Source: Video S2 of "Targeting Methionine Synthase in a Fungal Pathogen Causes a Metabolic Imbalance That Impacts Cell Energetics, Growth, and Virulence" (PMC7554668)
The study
The authors work with the mould Aspergillus fumigatus. They put the methionine synthase gene metH under a tetOFF promoter, so that adding doxycycline (Dox) turns the gene down, and examine what this does to the fungus. Dox is a drug in its own right, so its effect on unmodified fungus also has to be checked.

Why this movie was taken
It is the wild-type companion to a time-lapse of the metH_tetOFF strain. The wild type has no Dox-controlled gene. Conidia (spores) were incubated in imaging chambers at 37°C and Dox was added during filming. The images are greyscale transmitted light, with no fluorescent marker. A vertical seam divides the frame into two halves; neither is labelled as a different condition, and they are probably two fields of the same culture (unsure). The printed clock runs from -6.0 h to 21.0 h, with zero presumably being Dox addition; a "+ Dox" label marks frames with the drug. The Dox dose for this movie is not stated. Scale bar 40 µm.

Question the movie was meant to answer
How does the wild-type fungus grow before and after Dox is added?

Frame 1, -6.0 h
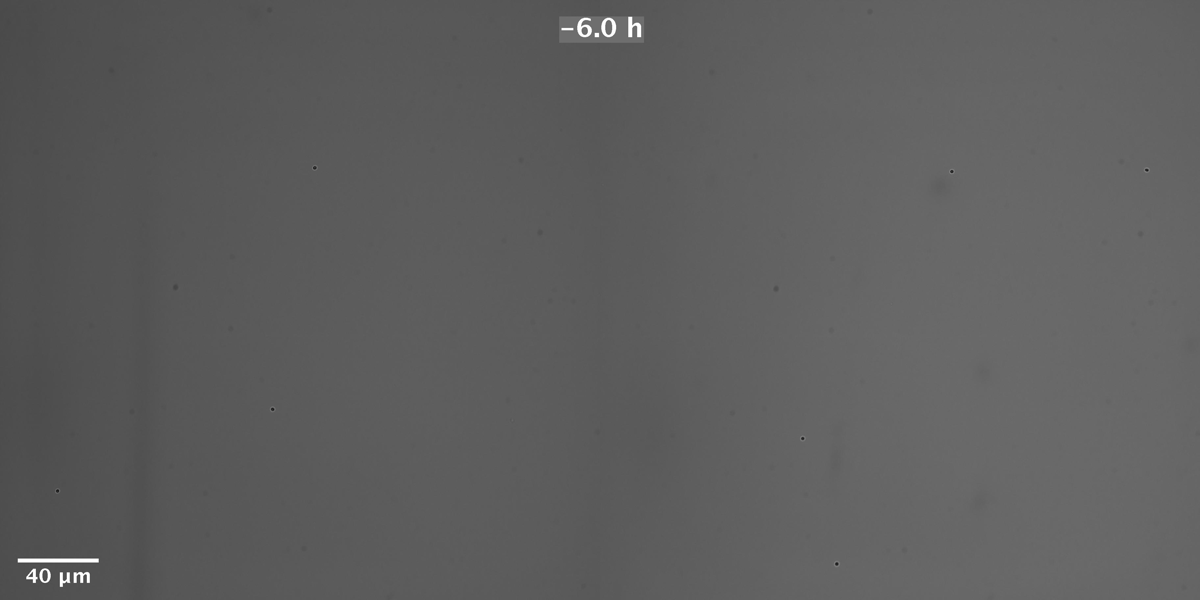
The system is *Aspergillus fumigatus* at the start of its life cycle, as single conidia scattered far apart on the chamber floor. Seven are in view across both halves, each a compact, dark, refractile body roughly 2-3 µm across, with no germ tube. That is the size of a resting or barely activated spore. The fainter specks that recur at the same place in both halves are probably dirt in the optics, not spores.

A resting conidium is known to hold little water, run a low metabolism and carry a wall of rodlet hydrophobin and melanin. Water, nutrients and 37°C break dormancy: the spore restarts translation, takes up water and swells evenly, then establishes polarity and pushes out a germ tube. The hypha extends at its tip, where vesicles deliver membrane and wall-building enzymes, and later forms septa and branches.

Growth needs methionine for protein and for S-adenosylmethionine, and methionine synthase makes it while recycling folate. Here metH stays under its own promoter, so Dox should not switch it off. A direct effect of the drug, for instance through inhibition of mitochondrial translation, could still slow growth, although on plates wild type tolerated up to 100 µg/ml with little change in radial growth (PMC546209); the dose here is not stated. There is no Dox label yet, so these six hours show the spores before the drug.

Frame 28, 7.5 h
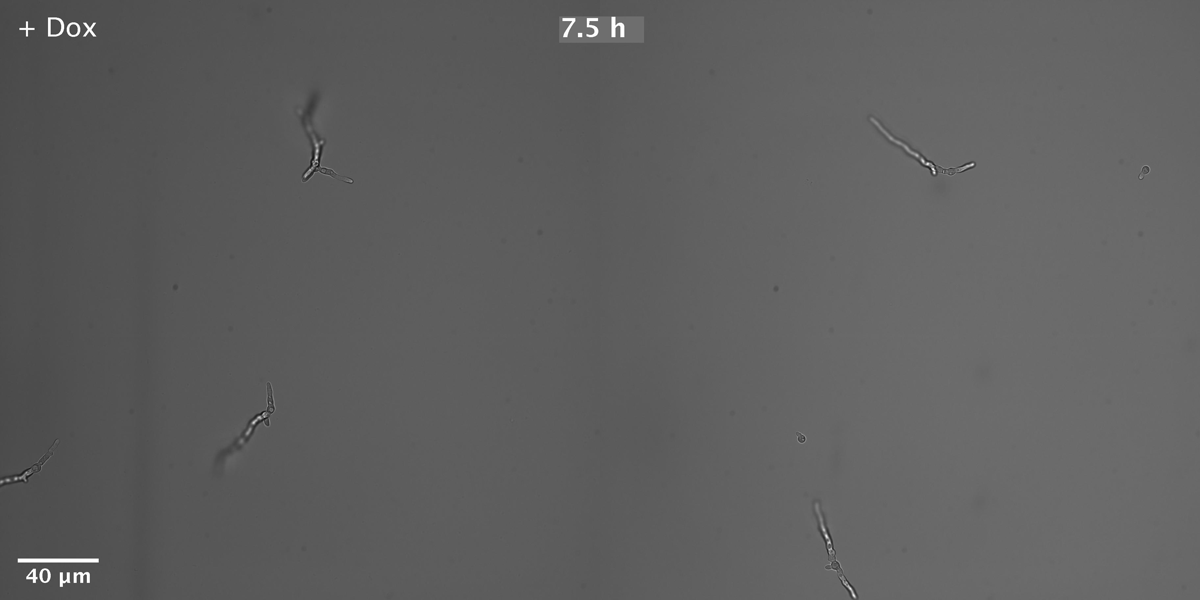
The conidia have broken dormancy and turned into germlings, with all the visible tip growth happening after Dox was added. Before the drug, five of the seven spores swelled evenly to about one and a half times their starting diameter, as expected from water uptake and wall loosening, while the other two barely changed. Those five put out their first germ tubes between 2.0 and 3.0 h, eight to nine hours into filming and at much the same time in both halves. They now carry two or more tubes each, some rising out of focus from the chamber floor.

The longest tube, in the right half, went from roughly 15 to 45-50 µm in the last 2.5 h, faster than at first. This probably reflects a growing cytoplasm supplying more vesicles to the tip. The two laggards, both in the right half, began to swell visibly only at about 2-3 h; one polarised near 7.0 h and the other is just pushing out a tube now. They were already behind before Dox arrived, so uneven activation is likelier than a drug effect; in published time-lapses, sister conidia began swelling anywhere from about 1 to 10 h (PMC7825634).

Dox therefore does not block wild-type germination or early extension. The undrugged hours cover swelling but not hyphal growth, so a modest slowing by Dox cannot be excluded.

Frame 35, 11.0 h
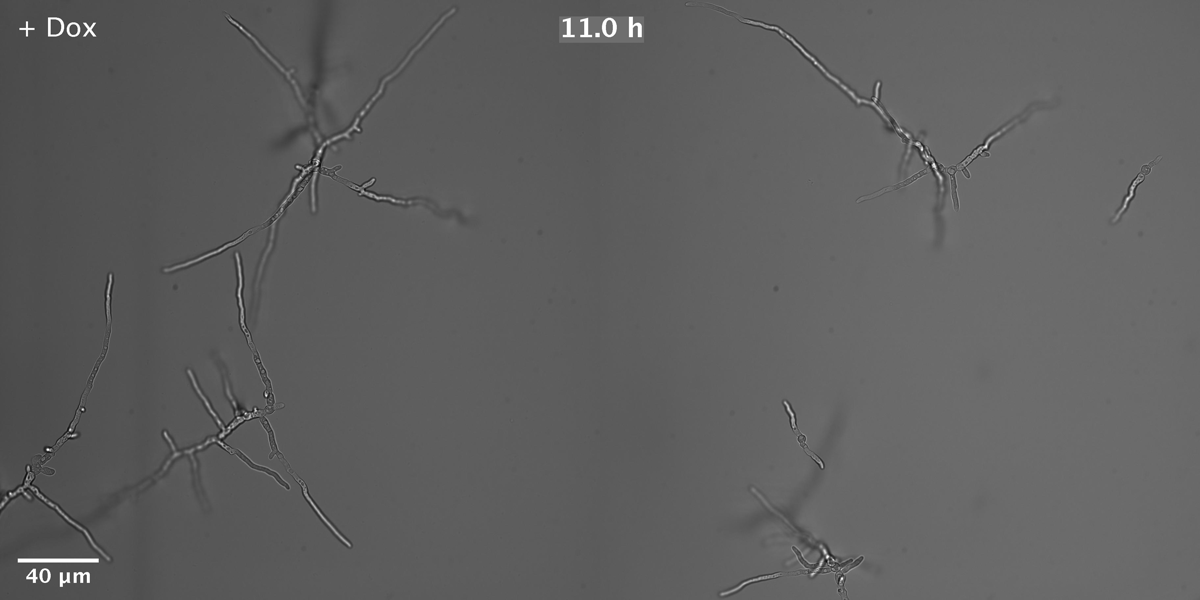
The germlings have become small branching mycelia, and growth is accelerating in Dox. The longest hypha in the right half adds roughly 100-115 µm in 3.5 h, about 30 µm/h on average, more than double its earlier pace. A branch that emerges near 8.0 h on the upper germling in the left half extends at about 20 µm/h until 10.0 h and then roughly doubles its speed. New tips arise mainly along older stretches behind the leading tips, so each colony adds growth sites while its first tips keep advancing. The expanding cytoplasm probably makes enough vesicles to supply several tips.

Several hyphae have bright, refractile ends and paler, granular older stretches, perhaps because cytoplasm moves forward as vacuoles fill behind, though focus contributes.

Both laggards now grow: the later one, which had just polarised, shows a second tube opposite the first at about 8.0 h, and the other adds a second tube near 9.5 h. This supports uneven activation and shows that a spore can set up polarity twice in Dox. The lowest right-hand germling shifted between 9.5 and 10.0 h, so its change is not all growth. Subtle slowing remains untestable, because neither half is identified as undrugged.

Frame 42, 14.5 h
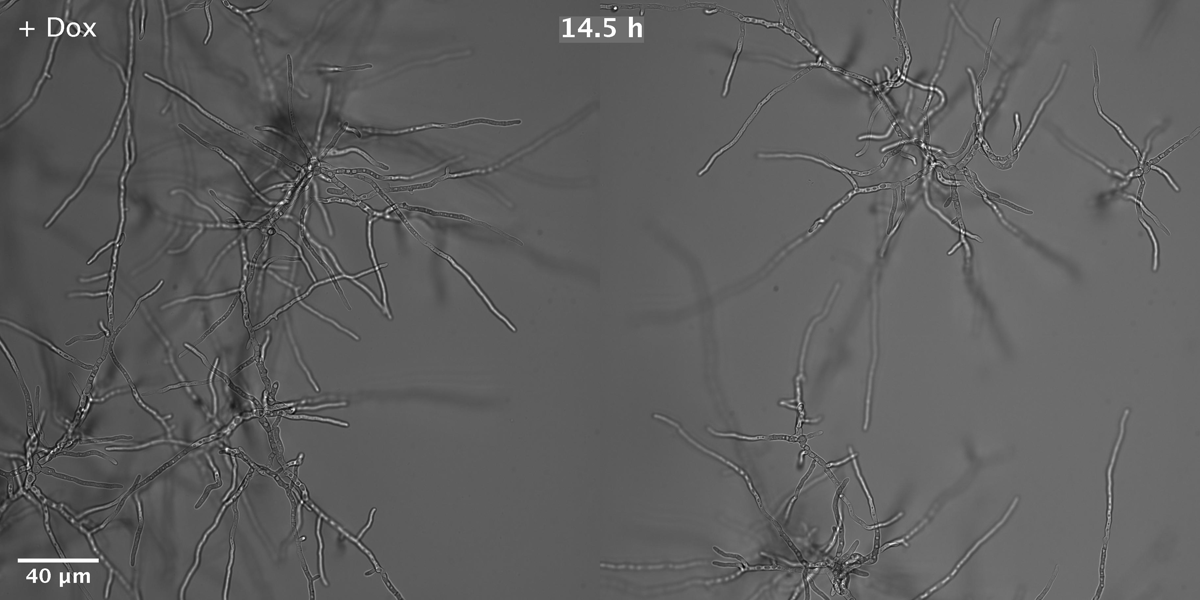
The mycelia now grow mainly by multiplying their tips, with individual hyphae also faster than before. New branches crowd the older hyphae of the upper left-half colony from about 11.5 h; by 13.0 h many are long, and some are branching themselves. Septation probably leaves subapical compartments able to set up new polarity sites, while stored vesicle supply exceeds what the first tips can use, but neither septa nor vesicles are resolved here.

The fastest tips lead into open space. One lateral from the upper left-half colony advances about 30 µm in the half hour to 14.0 h and about 37 µm in the next, some 75 µm/h, and an out-of-focus hypha below it reaches about 65 µm/h. A hypha entering the right half from below by 13.0 h holds a steadier 45 µm/h or so. None shows branches near its tip, consistent with a leading tip drawing supply from far behind. Both laggards have branched too, the rightmost now a small star.

Hyphae of neighbouring colonies cross without stopping, probably at different heights; fusion cannot be judged. Some of the filling-in comes from hyphae entering the field. After 14.5 h in Dox, wild-type growth shows no sign of arrest.

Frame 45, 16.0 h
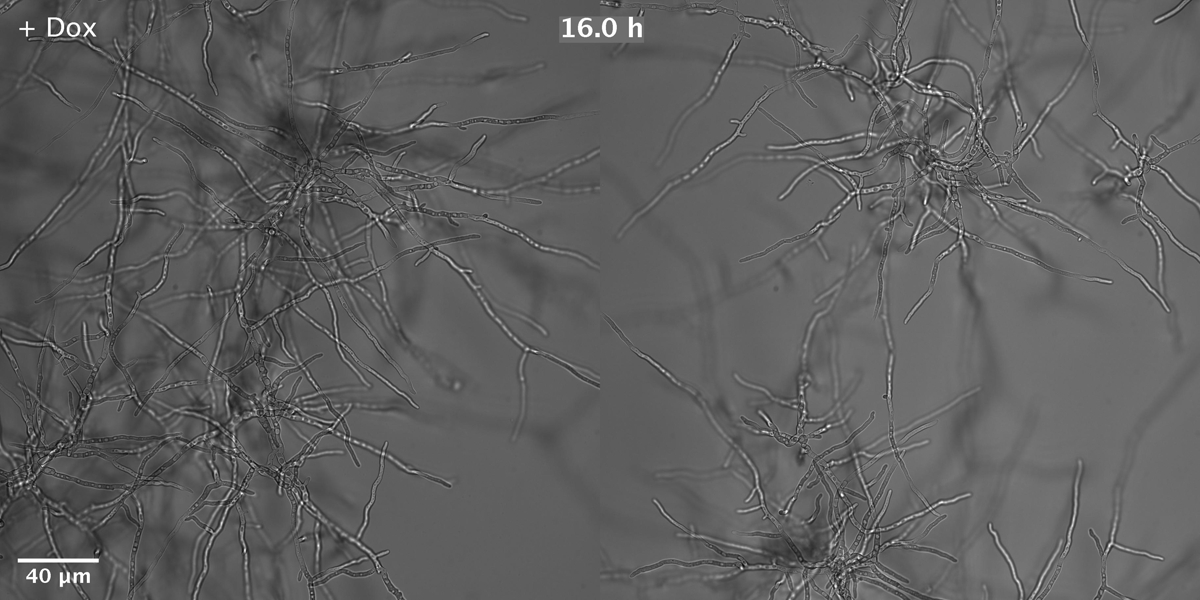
The mycelia are filling space by adding branches, while the fastest tips trade speed for new tips. The leading lateral of the upper left-half colony, which had been advancing at about 75 µm/h, splits at its apex into three at about 15.0 h; the arms then each advance at about 40 µm/h. The fast out-of-focus hypha below it also slows to about 40 µm/h and splits in two at 15.0-15.5 h. The supply to one fast apex can apparently sustain several tips, each at a more ordinary speed. Its growth machinery probably divided, or new polarity sites formed just behind it. The previously unbranched leading hypha in the right half instead branches around 15.0 h, about 70-80 µm behind its tip, as expected once a subapical region can set up new polarity.

Behind its apical split the left-half hypha also adds laterals, one by 15.5 h about 70 µm back and two more by 16.0 h nearer the split, so branching follows the advancing tip. Not every new site succeeds: a stub on the neighbouring hypha stays only a few micrometres long, probably through weaker local supply. Rounded bodies fill older hyphae near the colony centres, probably vacuoles, which supports the earlier idea that cytoplasm moves forward.

Sixteen hours of Dox has stopped neither extension nor formation of new tips.

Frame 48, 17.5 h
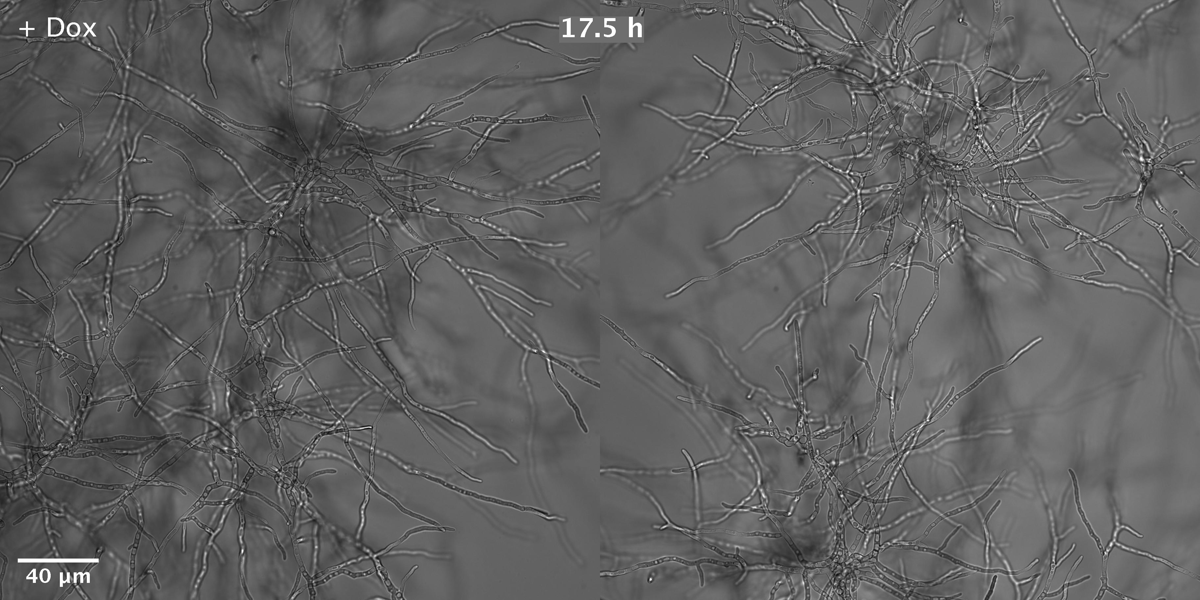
The colonies are dividing labour: margin tips keep exploring while some interior tips nearly stop. In the left half, a leading hypha of the lower colony advances about 55-60 µm in 1.5 h, close to 38 µm/h. Some tips in the right half manage only about 25-30 µm/h. Deep in the left-half mycelium, one branch adds about 17 µm by 16.5 h, then only 5 µm or so, and several short laterals barely change. Local nutrient or oxygen depletion could cause this, or cytoplasm being drawn toward the margin; some tips may also tilt out of focus. Margin tips share the same medium, so a uniform Dox effect is unlikely.

Branching continues: a long left-half hypha puts out a new lateral between 16.5 and 17.0 h, and short branches crowd the upper right-half colony's core. More blurred hyphae suggest that the fungus is also filling the chamber's depth. Rounded, probably vacuolar bodies persist in older compartments, with no obvious lysis.

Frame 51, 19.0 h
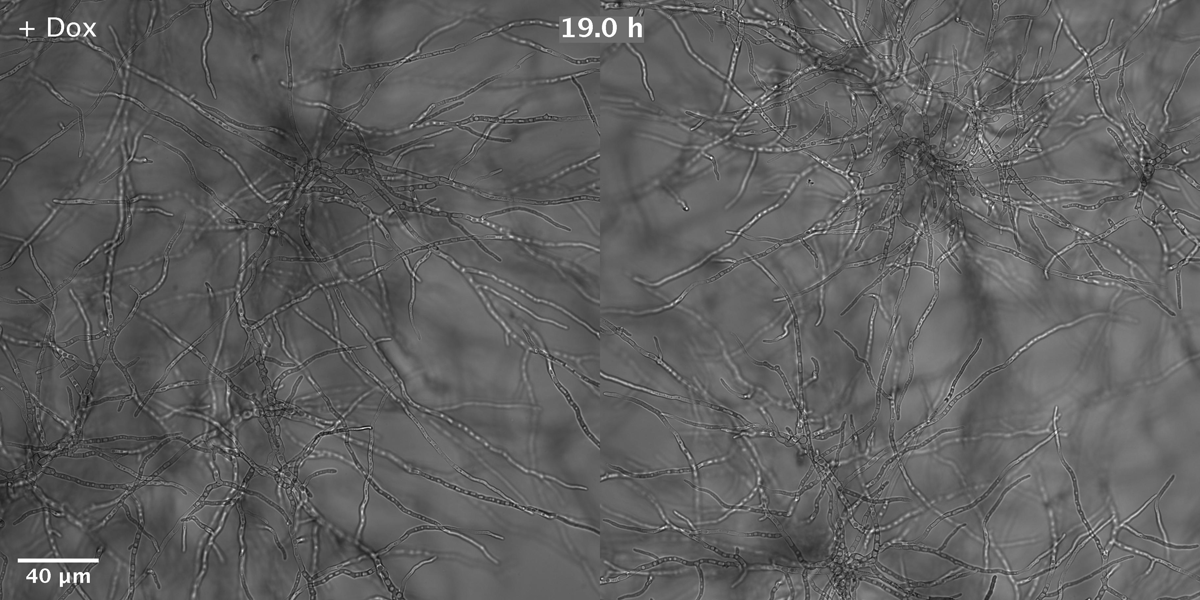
The mycelium is nearing saturation, and the denser half gets there first. The left half, where hyphae had covered a given share of the field about 1.5 h before those in the right, adds little after 18.0 h; even its tips at the open lower margin creep at about 15-25 µm/h. The right half is still filling in.

There, tips growing between neighbouring colonies stop one after another. Between the two upper right-half colonies, a branch pointing at the smaller star adds about 14 µm by 18.0 h, then 3 µm, then nothing. One from the star gains about 10 µm and halts. Another grows about 17 µm, then stops by 18.5 h where it meets or crosses a neighbour's hypha; fusion cannot be judged. Staggered stopping in crowded zones fits local nutrient or oxygen depletion, perhaps with tips sensing neighbours.

In contrast, a hypha from the lower right colony holds about 33 µm/h into the gap, tilting out of focus as it goes. One branch beside it adds about 10 µm by 18.5 h, then stops, and by 19.0 h its last 35 µm or so has turned darker. Rows of round, probably vacuolar bodies line older stretches, consistent with cytoplasm moving toward active tips.

The half with the head start slowing first fits crowding better than a fixed time in Dox, but a late drug contribution remains possible.

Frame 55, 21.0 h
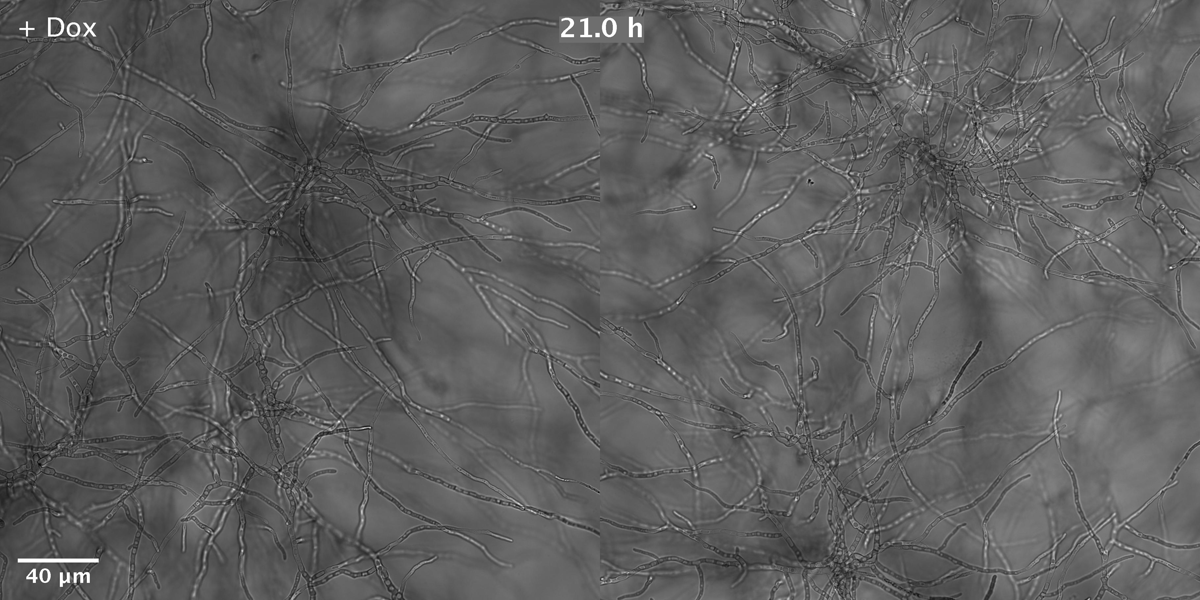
The mycelium is entering a stationary state, and arrest now reaches tips facing open space. The gap-crossing hypha of the lower right colony, earlier near 33 µm/h, adds only about 7 µm by 20.0 h, then nothing visible. A tip below the star colony gains about 16 µm by 20.0 h, then roughly 3 µm. The last creeping tips of the left half halt after 19.5 h. Arrest is not total: one hypha in the right half still runs at about 30 µm/h until it nears the edge of view at 19.5 h, and a lateral near the middle of the field creeps about 15 µm between 19.5 and 21.0 h. Nutrients or oxygen are probably now limiting across the chamber, not only in crowded spots, although a tip leaving focus can seem to halt.

The stopped branch beside the gap-crossing hypha darkens further by 19.5 h and stays dark, while its neighbour looks unchanged. By 21.0 h the hypha that had left the view also shows abruptly dark segments, seen in that frame only. These compartments may have lost integrity or condensed their cytoplasm; in *A. fumigatus*, Woronin bodies close septal pores after injury and so confine cytoplasmic loss (PMC5345055). Death is not shown.

In the upper-left part of the right half, hyphae shift or defocus, so changes there are not all growth.

Wild type thus germinated and built dense mycelium over the 21 h after Dox was added; its late arrest fits crowding, but a drug contribution cannot be excluded, because neither half is identified as undrugged.

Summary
*Aspergillus fumigatus* builds a mycelium by waking its spores, setting up polarised growth and then multiplying tips. At -6.0 h, seven conidia lay dormant or barely activated; until Dox addition five of them only swelled and two barely changed. The five polarised between 2.0 and 3.0 h, the two laggards near 7.0 and 7.5 h. By 11.0 h most germlings had become small branching mycelia, with the longest hypha extending about 30 µm/h. As the cytoplasm expanded, probably supplying more vesicles, leading tips reached 45 µm/h and two in the left half about 65-75 µm/h by 14.5 h, before splitting at their apices and slowing to about 40 µm/h per arm. Older stretches behind the tips produced branches and filled with rounded, probably vacuolar bodies, consistent with cytoplasm moving forward.

From 17.5 h, interior tips nearly stopped while margin tips advanced. The left half, about 1.5 h ahead in filling its field, slowed about 1.5 h before the right. By 20.0-21.0 h most tips had stopped, including some facing open space. Nutrient or oxygen depletion is the likeliest cause, but neither was measured.

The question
The movie answers this partly. Before Dox, the wild type only swelled, so there is no hyphal growth to compare with growth afterwards. After Dox was added, all seven conidia germinated, and the fungus extended, branched and built a dense mycelium. Comparing -6.0, 11.0 and 16.0 h shows this clearly: at this unstated dose, Dox does not block wild-type germination or growth. On plates, doses up to 100 µg/ml likewise had little effect on wild type (PMC546209). The late arrest fits crowding better than a uniform drug effect, because growth accelerated for many hours in Dox and the half with the head start stopped first.

The layout limits this. In the study's companion movie of the metH_tetOFF strain, laid out alike with one Dox label, one half stalls as short germlings and resumes growth after the label goes, while the other builds dense mycelium. Its halves are therefore probably different conditions, and the halves here may be too. If one half here is undrugged, the similar onset of germination in the five prompt spores argues against a strong drug effect; if both are drugged, there is no control. A modest or late Dox effect cannot be excluded either way. This movie alone cannot show what loss of metH does.

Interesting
1. Spores of one culture germinated hours apart: five polarised at 2.0-3.0 h, two only near 7.0-7.5 h. The two had not visibly swollen before Dox, so the delay began before the drug, which favours uneven exit from dormancy over drug sensitivity. Such asynchrony is known for this species and its cause is not (PMC7825634). Timing many single spores with and without Dox would show whether the drug lengthens it.

2. Tips stopped in sequence, interior first, then between colonies, then some in open space, with the denser half ahead. I am fairly confident of the order, less so of individual stops, because tips leave focus. It could mean local depletion, self-inhibition or cytoplasm redirected to the margin; if only the left half had Dox, its earlier arrest could also be a drug effect. Perfusing fresh medium, varying spore density and imaging an oxygen sensor in three dimensions would test this.

3. One branch stopped and darkened along about 35 µm between 18.5 and 19.5 h while its neighbour looked unchanged, and another hypha darkened in segments in the last frame. These may be compartments dying behind plugged septa, or condensed cytoplasm. The darkening is clear, its cause very uncertain. Propidium iodide, a cytoplasmic fluorescent protein and a Woronin-body mutant would test it.

